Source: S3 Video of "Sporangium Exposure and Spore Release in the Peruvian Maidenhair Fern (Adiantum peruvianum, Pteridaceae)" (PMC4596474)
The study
The authors use time-lapse, microscopy and high-speed filming to examine how spores are liberated in this cultivated fern. Its sporangia (spore capsules) are borne on the underside of false indusia, small kidney-shaped flaps at the margins of the leaf segments (pinnules).

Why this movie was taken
To follow one false indusium through drying while its mass was recorded at the same time. A single mature false indusium was cut from its pinnule, and was filmed and weighed in a small balance chamber at about 23 °C and about 50% relative humidity, starting from the fully hydrated state. It is an ordinary unstained view with no fluorescent marker, so colours are those of the tissue and the background. Single panel, one frame per 5 min, 73 frames (about 6 h); no clock or scale bar is printed. For scale, false indusia in this study averaged 4.4 mm long and 2.8 mm wide.

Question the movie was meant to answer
Do the shape and position of a detached false indusium change as it loses water, and if so, when and in what manner?

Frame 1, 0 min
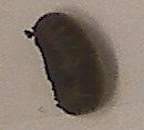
The false indusium is a flap of pinnule margin folded under the leaf, and it carries the sporangia on the surface that normally faces the lamina. It therefore shelters the spore capsules until they are ready. In ferns of this kind, each sporangium is opened by its annulus, a row of cells with unevenly thickened walls. Evaporation puts the water in these cells under tension and bends the capsule open, then cavitation lets it snap back and throw the spores.

That catapult works best if the sporangia are exposed, so the experiment asks whether the flap itself also moves as it dries. If its two faces or tissue layers shrink unequally, the flap should bend. Because it has been cut from the pinnule, any bending must come from its own tissue rather than from the leaf.

The flap now starts fully hydrated, and its broad, smoothly rounded kidney shape fits tissue still distended by water, with no folding or curling. The slightly concave, ragged side is probably where it was cut from the margin, and the convex side the free edge. A soft shadow beside the convex side suggests that this part stands off the support. No individual sporangia can be distinguished, so their state is unknown.

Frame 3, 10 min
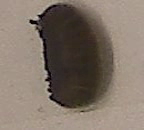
The flap has begun to move before it visibly shrinks or folds. It keeps its length and rounded outline but pivots on its support by roughly ten degrees, in similar steps over the two five-minute intervals. A small mark on the support stays where it was, so the flap itself turned rather than the camera.

Water is probably leaving the tissue already, though the mass record is not shown here. A slight change in curvature would shift the points on which the flap rests and make the whole piece swing. Evaporation of a water film holding it to the support, or air movement in the chamber, could do the same, so pivoting alone does not prove bending.

The presumed cut side offers a weak hint of real deformation: it looks straighter, and small projections stand out more clearly, as if that rim were tilting. These may be torn tissue or sporangia. The convex side still casts its shadow, with no obvious curling, so any bending remains slight.

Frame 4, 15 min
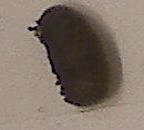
The flap reverses its swing while its tissue still holds most of its form. In this one interval it turns back by about 12–14°, undoing the roughly ten degrees turned in the previous ten minutes and ending slightly past its starting angle, with stationary marks on the support confirming real movement. The end with several small projections travels about 0.7 mm and the opposite end about 0.25 mm, so the flap is not spinning about its centre but probably rests mainly toward the slower end.

A reversal is hard to explain by tissue bending steadily one way. It fits better a light flap rocking between contact points, as a slight early warp could allow, or being dragged and released by a shrinking water film, or being moved by air. The swing therefore says little by itself about how far drying has deformed the tissue.

Length and width hardly change, so the tissue has not visibly shrunk or curled. Along the presumed cut side, the rim is slightly more concave and its projections look rounder and better separated. This weakly supports local tilting. The projections could be sporangia coming into profile, but no annulus is resolved, and no capsule opening or spore release can be seen.

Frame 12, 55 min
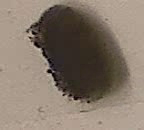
The false indusium is now bringing its sporangia into view, and some have probably begun to fire. The flap keeps turning the same way, but by only about 7° over these 40 minutes against twice that in the last five-minute step, so deformation now dominates. At one corner of the presumed cut side a dark clump opens out into separate bodies. Along that side the rim becomes beaded, most clearly from about 35 min, and by 50–55 min bodies also line the formerly smooth end farther from the clump. This suggests that the margin is lifting or tilting, probably because one tissue layer shrinks more than the other as water leaves. The convex rim is still not separated from its shadow, and the shadow reaches no farther out than before, so the free edge has not yet visibly risen.

Scaled to the average flap, the bodies are roughly 0.1–0.2 mm across, about right for sporangia, so the projections I thought might be torn tissue are more likely capsules. Specks begin to appear on the bare support at 20 min and accumulate, some remaining in place and others vanishing between frames. Ejected spores or spore clumps are the likeliest source, although dust is possible and no annulus motion can be resolved.

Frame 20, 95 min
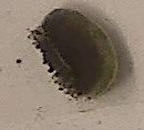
The flap is still bending, and the bending is turning its sporangium-bearing side outward, so more capsules are exposed. Along the presumed cut side, capsules separate into a ragged fringe. A pale line appears behind them from about 60–70 min, and the strip between line and fringe widens through 95 min. The line is probably the flap's edge or a fold, with sporangia spreading beyond it as that margin rolls. The opposite margin resolves into a thin, crisp rim, mostly between 60 and 75 min, with its shadow clearly separate. The outline also shortens by several percent, which curling or shrinkage could produce. Gradual change over tens of minutes suits uneven drying across the tissue.

Between 60 and 65 min, a body just under 0.2 mm wide lands about 0.9 mm from the nearest capsules and stays there. It may be a whole sporangium thrown or shed, since it is too big for one spore, though a spore clump is possible. Its source cannot be identified: the one capsule that stood clear of the middle of the fringe before the landing is still there afterwards. The release itself falls between frames.

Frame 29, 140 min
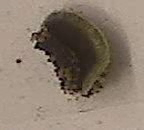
The false indusium is now rolling up, with its sporangium-bearing face on the outside of the bend. It narrows across the middle by roughly a fifth, far more than it shortens. Meanwhile the convex rim draws inward, and the gap between that rim and its shadow's outer edge widens. That favours lifting and curling over flat shrinkage, although some shrinkage probably contributes. The likely cause is that the face toward us contracts more than the sporangium-bearing face as water leaves.

Exposure spreads to a second margin. A dark edge emerges beyond the convex rim near one end at about 110 min, and by 140 min it has become a cluster of separate capsules. The opposite side becomes more deeply concave, gradually through the second half of this interval rather than in one step, and the strip between fringe and pale line keeps widening.

Brownish patches appear among the fringe capsules, perhaps opened or emptied walls. A few fresh specks suggest continued spore release, but no annulus movement is resolved.

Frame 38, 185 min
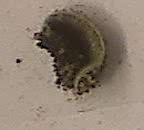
The false indusium is now curling most strongly at one end, where the drying tissue lifts its convex rim and folds it inward over the face toward us. The rim there changes from nearly straight to a tight hook, moving in by about 0.6–0.7 mm. It advances smoothly, doing most of this by about 165 min and slowing after that, as continuous drying of the tissue would give rather than a snap. The pocket of sporangia behind it opens wider, as expected if that face contracts more than the sporangium-bearing face. Elsewhere the rim moves inward only modestly, so bending is local, perhaps because this end dries faster or is thinner.

Exposure also reaches the opposite end: from about 150–160 min a row of dark bodies comes into view just outside its rim and is distinct by 185 min, probably more capsules rolling into view. At the nearby corner of the fringe, the brownish cluster is smaller and darker by 185 min, so capsules there may have snapped shut, been lost or turned away; a refresh of the compressed image at 180 min makes the exact moment uncertain.

The earlier pale line dissolves into mottled tissue, which favours a transient fold over a fixed edge. Few fresh specks appear, so ongoing spore release remains uncertain.

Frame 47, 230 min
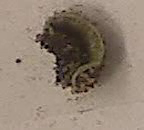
The false indusium keeps curling, but more slowly, as expected if the tissue has lost much of its free water, though no mass reading is shown to confirm this. Its length and the position of most of its convex rim change by only a few percent. The hooked end still creeps inward, by about 0.1 mm, widening the pocket of exposed sporangia. Many capsules there turn paler and browner, most clearly by 230 min, which could mean opened or emptied walls, or newly turned surfaces.

Along the presumed cut side, the concavity deepens gradually across the interval, by a little under 0.1 mm, and several projecting capsules no longer stand out. They may have snapped closed, been shed or rotated behind the margin. The brownish cluster at the corner is conspicuous again by 230 min, so its earlier shrinkage was probably a change of posture rather than complete loss.

A few fresh specks settle beyond the fringe around 220–230 min, suggesting that spore release continues, although no annulus motion is resolved.

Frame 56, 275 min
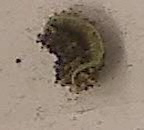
The false indusium has almost stopped curling, which suggests it is approaching a dry, stable posture. The hooked rim, overall length and presumed cut side stay within a few percent of their earlier positions. The slowing noted at 230 min has therefore continued, although water loss cannot be read without the mass record.

The clearest late movement is at the end opposite the hook. The rim there draws slightly inward and becomes distinct from a row of separate capsules standing outside it, gradually from about 240 min. This end seems to be slowly repeating the exposure the hooked end completed earlier, perhaps because it dries later.

The capsules themselves still change: those in the hooked pocket become more uniformly tan with fewer dark bodies, and the corner cluster breaks into separate dark points. Emptied walls would fit, as would changes in posture. A few new specks settle beyond the convex side, one persisting from about 250 min, so some spores are probably still being thrown after the flap itself has nearly stopped.

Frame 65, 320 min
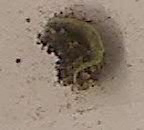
The false indusium has nearly settled, but its sporangia are still changing and probably firing. The hooked rim stays within a few percent of its earlier position, while the specks on the support become about a third more numerous than before 300 min, especially beyond the hooked end and around the opposite end. Their exact onset is uncertain, because a refresh of the compressed image at 300 min brings out faint marks that may have landed earlier. The increase still strengthens the case that spore release outlasts bending. Each annulus has to dry to its own cavitation point, so sheltered capsules probably fire late, once the flap has already exposed them.

Between 295 and 300 min, a second body, only about 0.15 mm across, lands roughly 0.7 mm from the corner cluster and stays there. It is smaller than the first, so it could be a whole sporangium, an emptied one or a spore clump; its source cannot be identified.

Several dark bodies disappear from the hooked end's outer margin, which retreats slightly, and pale patches appear near the corner cluster at about 310 min. Shed or opened capsules would explain both, although small changes in posture could too. No annulus movement is resolved.

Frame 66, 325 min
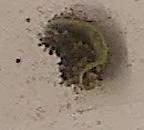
The false indusium suddenly shifts on its support, though its curl is largely kept. The two landed bodies and the older specks stay put, so the tissue itself moved. The hooked end swings away from the cut side by roughly a quarter of a millimetre while the opposite end barely moves, a pivot of about 5° around that end. The convex rim's shadow travels with it. The rim moves somewhat farther than the fringe, so the flap probably also rocked or tilted slightly.

Such a jump after near stillness suits a stiff, curved flap losing or changing a contact point. Recoil from firing capsules, late warping or air movement could each trigger it. Fringe capsules stand out more separately and some tan bodies vanish from the hooked pocket's outer margin, but the new viewing angle could explain this, so fresh discharge is not established. "Nearly settled" at 320 min therefore applies to the curl, not the position.

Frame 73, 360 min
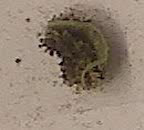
The false indusium keeps its new resting position, so the 325 min jump was a lasting change of contact, and only its slower end is still visibly bending. There, opposite the hook, the rim draws inward by roughly 0.2 mm, gradually over the 35 minutes, and straightens into a distinct band with separate capsules outside it. The hook barely changes, so "nearly settled" at 320 min fits the hooked end better than the whole flap. Local differences in drying or tissue thickness could explain this lag.

Discharge probably continues. Between 335 and 340 min, a capsule projecting at the corner nearest the hook disappears, small specks appear on the support beside it, and another lands a few millimetres away. All of these stay, as expected if a sporangium fired, although the act itself is not seen.

The flap shows no uncurling by the end, so in this drying run it holds its sporangia exposed while the remaining ones fire.

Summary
The false indusium acts as a drying-powered cover. It shelters the sporangia while hydrated, then bends to present them. The likely cause is greater contraction of the face toward us than of the sporangium-bearing face. The layers are not seen here, but in a companion recording of the adaxial face of a drying false indusium, which should be this exposed face, the cells draw closer together. The flap begins smooth, swings one way for 10 min and back again by 15 min. By 55 min its margins are beaded with capsule-sized bodies. It narrows by about a fifth between 95 and 140 min, and one end rolls smoothly into a tight hook, mostly between about 135 and 165 min, carrying the capsules outward. Curling slows by 230 min and nearly stops by 275 min, although the end opposite the hook keeps drawing inward to 360 min. A jump at 325 min is a change of contact with the support rather than new curling.

Specks, probably spores, appear from 20 min and are clearly more numerous after 300 min than before. In this and other ferns, the annulus bends the capsule open and then springs back, flinging spores when its cells cavitate. No annulus movement is resolved here, so discharge is inferred from specks and missing capsules.

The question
The movie answers this partly: it is clear about change of shape and position, but not about water loss, because no mass record is shown. Position changes first, by a swing and its reversal at 0–15 min, though a shrinking water film or moving air could cause these without bending. Shape change is evident by 55 min, strongest between about 60 and 185 min, slow after 230 min and incomplete at one end at 360 min. It is gradual and uneven: margins lift and roll inward, exposing sporangia, with no uncurling. Compare 0, 55 and 185 min for curling, and 185, 275 and 360 min for slowing and the lagging end. A single top view, one flap and no hydrated control leave bending angle, generality and cause unsettled here. Companion recordings show mature flaps still attached to the pinnule also curling back from the free edge, so the motion is not an artefact of detachment.

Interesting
The two ends curl on different schedules: one hooks by 185 min while the other still draws inward at 360 min. Tissue thickness, venation, sporangium load or local airflow could set this. I am confident of the lag, not its cause. In the companion recordings some attached flaps also start from one end. Filming several flaps in different orientations, then sectioning both ends, would test it.

Spore-like specks increase after curling has nearly stopped. Sheltered capsules may dry later, so that exposure precedes much of the firing. I am moderately sure, since specks could be dust or resettled spores, and periodic refresh of the compressed image at 300 min blurs their arrival times. High-speed filming of tagged sporangia with simultaneous weighing, plus a flap held flat, would show whether curling affects discharge.

Two larger bodies land on the support, one just under 0.2 mm across at 60–65 min and one about 0.15 mm across at 295–300 min. They may be whole sporangia, which could carry spores away together: in a companion recording of this fern, many whole sporangia drop off an attached flap during shedding. That makes detachment plausible without blaming the cut, but clumped spores fit too. Collecting them for microscopy would decide.

